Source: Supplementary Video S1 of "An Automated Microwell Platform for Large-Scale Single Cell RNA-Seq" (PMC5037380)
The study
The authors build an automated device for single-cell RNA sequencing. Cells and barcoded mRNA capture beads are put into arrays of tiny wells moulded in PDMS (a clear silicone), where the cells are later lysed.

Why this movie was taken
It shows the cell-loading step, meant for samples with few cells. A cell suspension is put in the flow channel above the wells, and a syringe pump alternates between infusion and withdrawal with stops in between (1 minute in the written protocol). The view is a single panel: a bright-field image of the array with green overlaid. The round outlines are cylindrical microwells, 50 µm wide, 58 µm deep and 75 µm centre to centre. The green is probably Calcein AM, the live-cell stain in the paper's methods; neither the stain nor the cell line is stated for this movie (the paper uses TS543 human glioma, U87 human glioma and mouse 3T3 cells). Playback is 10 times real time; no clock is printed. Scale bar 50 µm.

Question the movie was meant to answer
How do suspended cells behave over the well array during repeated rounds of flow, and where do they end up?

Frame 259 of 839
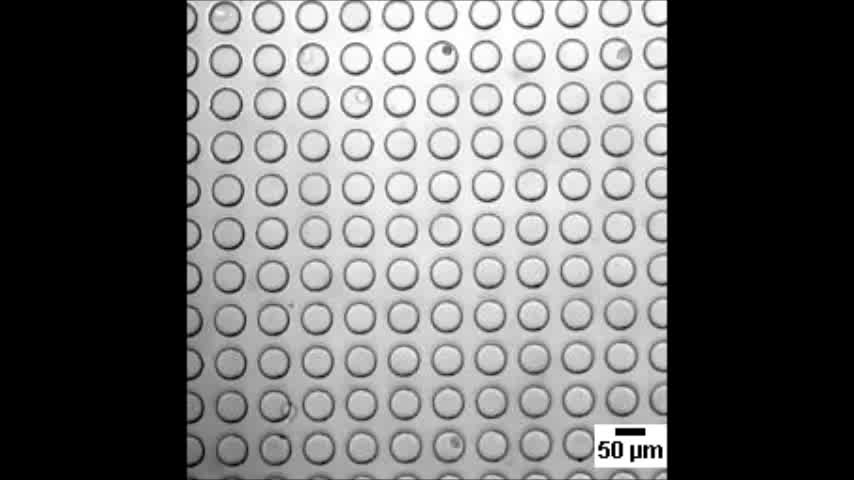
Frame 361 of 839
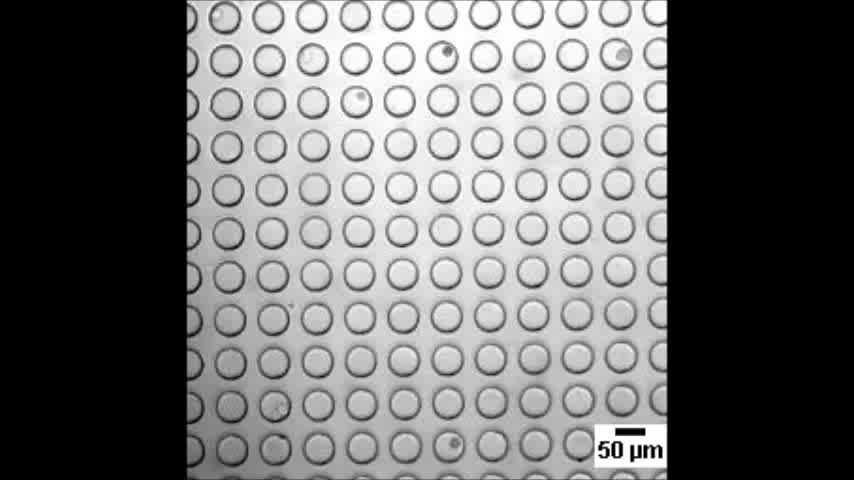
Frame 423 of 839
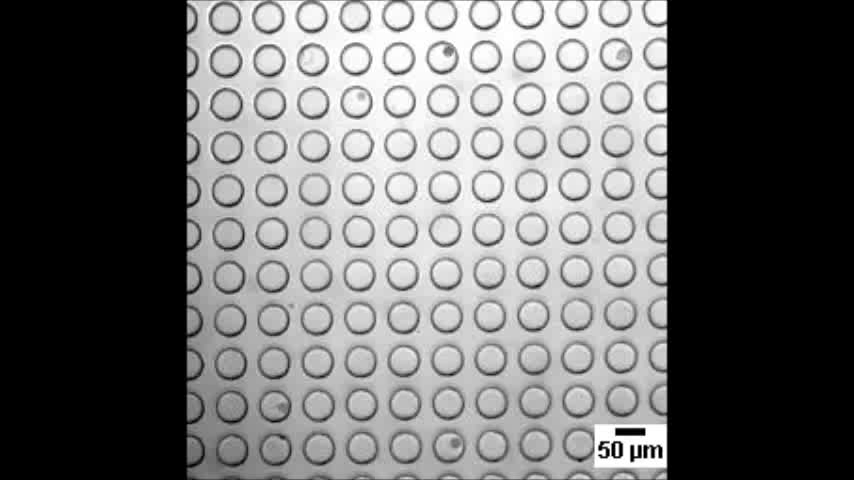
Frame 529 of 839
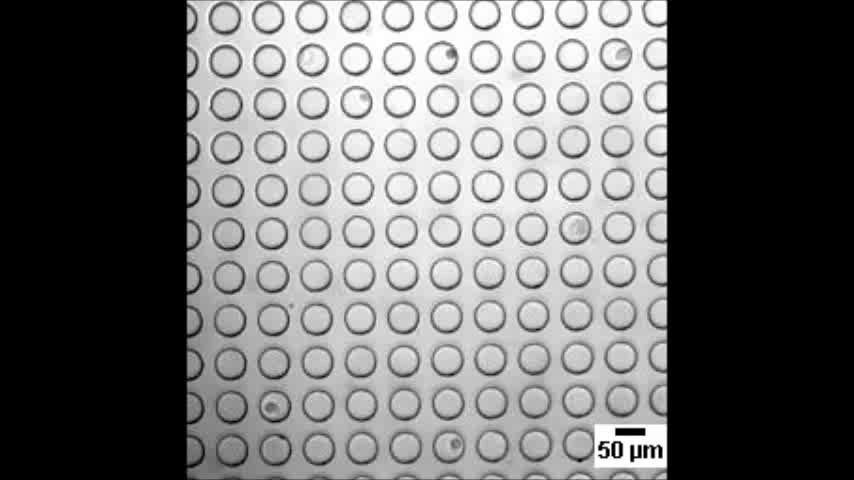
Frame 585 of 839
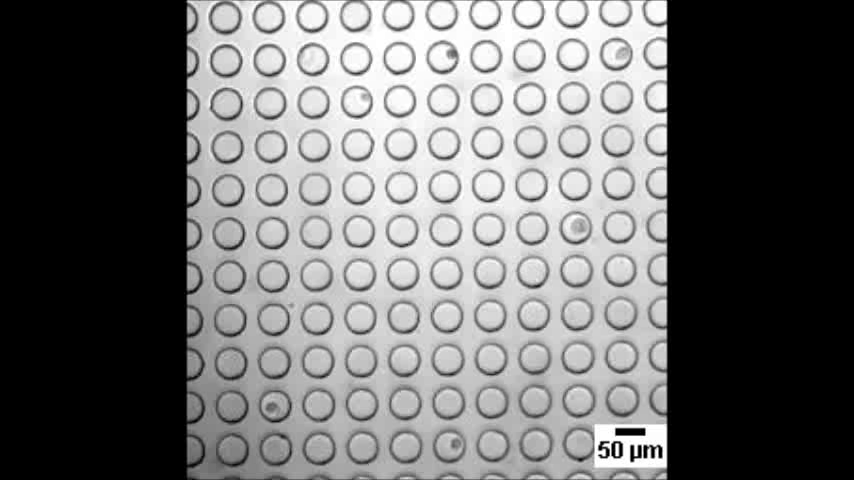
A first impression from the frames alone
Settled cells step against the stream while a shallower cell steps with it, which suggests a flow-driven eddy in each well. Seen: when newcomers drifted left (231-247, 423-433), darkened cells stepped right by up to about 10 µm. When bodies ran right (627-629), the captured cells stepped left by about 2-10 µm. At 423-425 the tenth-row cell, the latest to darken, jumped about 20 µm left with the stream in the same interval that three longer-settled cells moved right. Opposite motion in different wells at one moment cannot be stage drift or an overlay shift. Established: shear over a cavity about as deep as it is wide drives a recirculation whose lower part runs backward. Inference: a cell is sheltered but still stirred, and its depth relative to the eddy centre decides whether a stroke carries it toward the rim or holds it. A competing reading is a fast, unsampled stroke in the opposite direction, with the visible drift being recoil.

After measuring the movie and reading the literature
Cells in wells shift against the stream
In three rounds of flow over tiny wells, six cells already sunk in them jumped by about 1 to 20 micrometres, in 13 of 14 cases opposite to the drift of cells seen above just afterwards, which a slow eddy inside each well would explain, although the direction of the fast push itself was not filmed.

The direction of the fast push was not seen in any of the four pulses that moved settled cells, nor was cell depth measured, so the eddy is an inference. The movement itself is firm.

Six captured cells were tracked against the well array. Between strokes their position is steady to about 0.1 µm per interval; at strokes they jump together. In round 2 three of three go right by 4-10 µm. In round 3 four of five go right by about 1-8 µm and the tenth-row cell goes 21 µm left. In round 4 six of six go left in two pulses. Newcomers then drift left, left and right. So 13 of 14 net displacements oppose the visible drift, in only three independent rounds. A second tracker gives the same signs, and neighbouring empty wells stay within 0.03 µm.

Steps and drift are consecutive, not simultaneous. While newcomers run 80-145 µm right at 627-629, settled cells move at most 0.5 µm. The drift may be the tail of the stroke or its recoil. For a tail: in round 1 a streaked body at frame 51 is followed by one at the same height 112 px further left, still drifting left. This is one body. For recoil: the protocol alternates infusion and withdrawal, but drifts run left three times, then right. Some steps also relax partly between strokes (B, C and D, up to 3.5 µm), which I have not explained.

The simplest account is ordinary cavity flow. A 2D calculation for this geometry puts an eddy centre 17-19 µm below the rim, with return flow beneath of about 1-4% of the nearby stream speed. That has the right sign and a plausible size for strokes of some hundreds of micrometres.

The tenth-row cell moved against its neighbours in the same interval, which supports recirculation. It is one case and does not prove a depth rule: it was still darkening, but was also against the right-hand wall, where the same eddy would turn it up and across.

In the passages, figures and supplement examined, the source paper reports captured cells by round and no movement within wells. Recirculation that disturbs cells in microwells is described in PMC6953038; a possibly closer paper on grooves could not be opened. What is left as new is a small measured example of known fluid mechanics.

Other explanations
1. Unsampled fast stroke in the same direction as the settled cells' step, with the visible drift as recoil (about 0.22). For: stroke direction unseen in 4 of 4 settled-cell pulses; drifts left, left, left, right against an alternating protocol; consecutive timing; bodies vanish unseen during strokes. Against: settled steps (right, right, left) do not alternate strictly either; in round 1 the part-caught fast phase appears leftward like its tail; drift decays without a seen reversal; E against its neighbours needs recirculation in any case.
2. PDMS flexing or elastic pumping, alone or added (about 0.08). For: the array flexes -0.09 and -0.18 px in y at 233 and 423, and some cells relax back. Against: neighbouring empty wells end within 0.03 µm; A keeps its steps; signs differ between wells. My earlier statement that displacements persist was too broad.
3. Stage drift, overlay or codec artefact (below 0.02): excluded by two trackers, empty-well controls and quiet periods.
4. Active cell movement (below 0.01): cells step together within 0.7-1.4 s (10x playback; interval assumes 30 frames/s).
5. Other or mixed (about 0.03).
For E's exception alone: shallower depth and wall position are about equally likely.

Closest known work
PMC6953038 (opened, passages read) is the nearest paper opened: simulations of triangular, round and square microwells (40 µm, 15 µm deep) under flow describe a spanwise vortex and inner vortices that disturb and rearrange cells in the well. Same: flow-driven recirculation acting on cells in microwells. Left as new: measured steps of individual settled cells opposite to the later visible drift, in deeper cylindrical wells with intermittent flow.
PMC5997373 (opened by keyword): sidewall grooves for cell trapping; keywords hit only its reference list, naming Manbachi 2008 (PMC2668874) and Khabiry 2009 (PMC2683980). Both were tried and are not in the open collection; Manbachi, 'Microcirculation within grooved substrates regulates cell positioning and cell docking', may be a closer precedent and is untested.
PMC10818955 (abstract only): simulated pulsed crossflow over cavities with particles in recirculation zones.
Reversed flow below the eddy centre of a cavity is established knowledge.

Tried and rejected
Drift, codec or tracking error: rejected by registration, quiet-period noise, a second tracker and empty-well controls. Streak search for stroke direction at 231-235, 421-425, 609-613, 623-627: nothing usable, although it does show the streaks at 51. Array flexing as a clue to pump direction: too small, and the same under recoil. Counter-motion during the slow drift: only B exceeds noise. Full persistence of the steps: not upheld, B, C and D partly relax. Recency of darkening as the general rule: not established. Undecoded frames: none available.

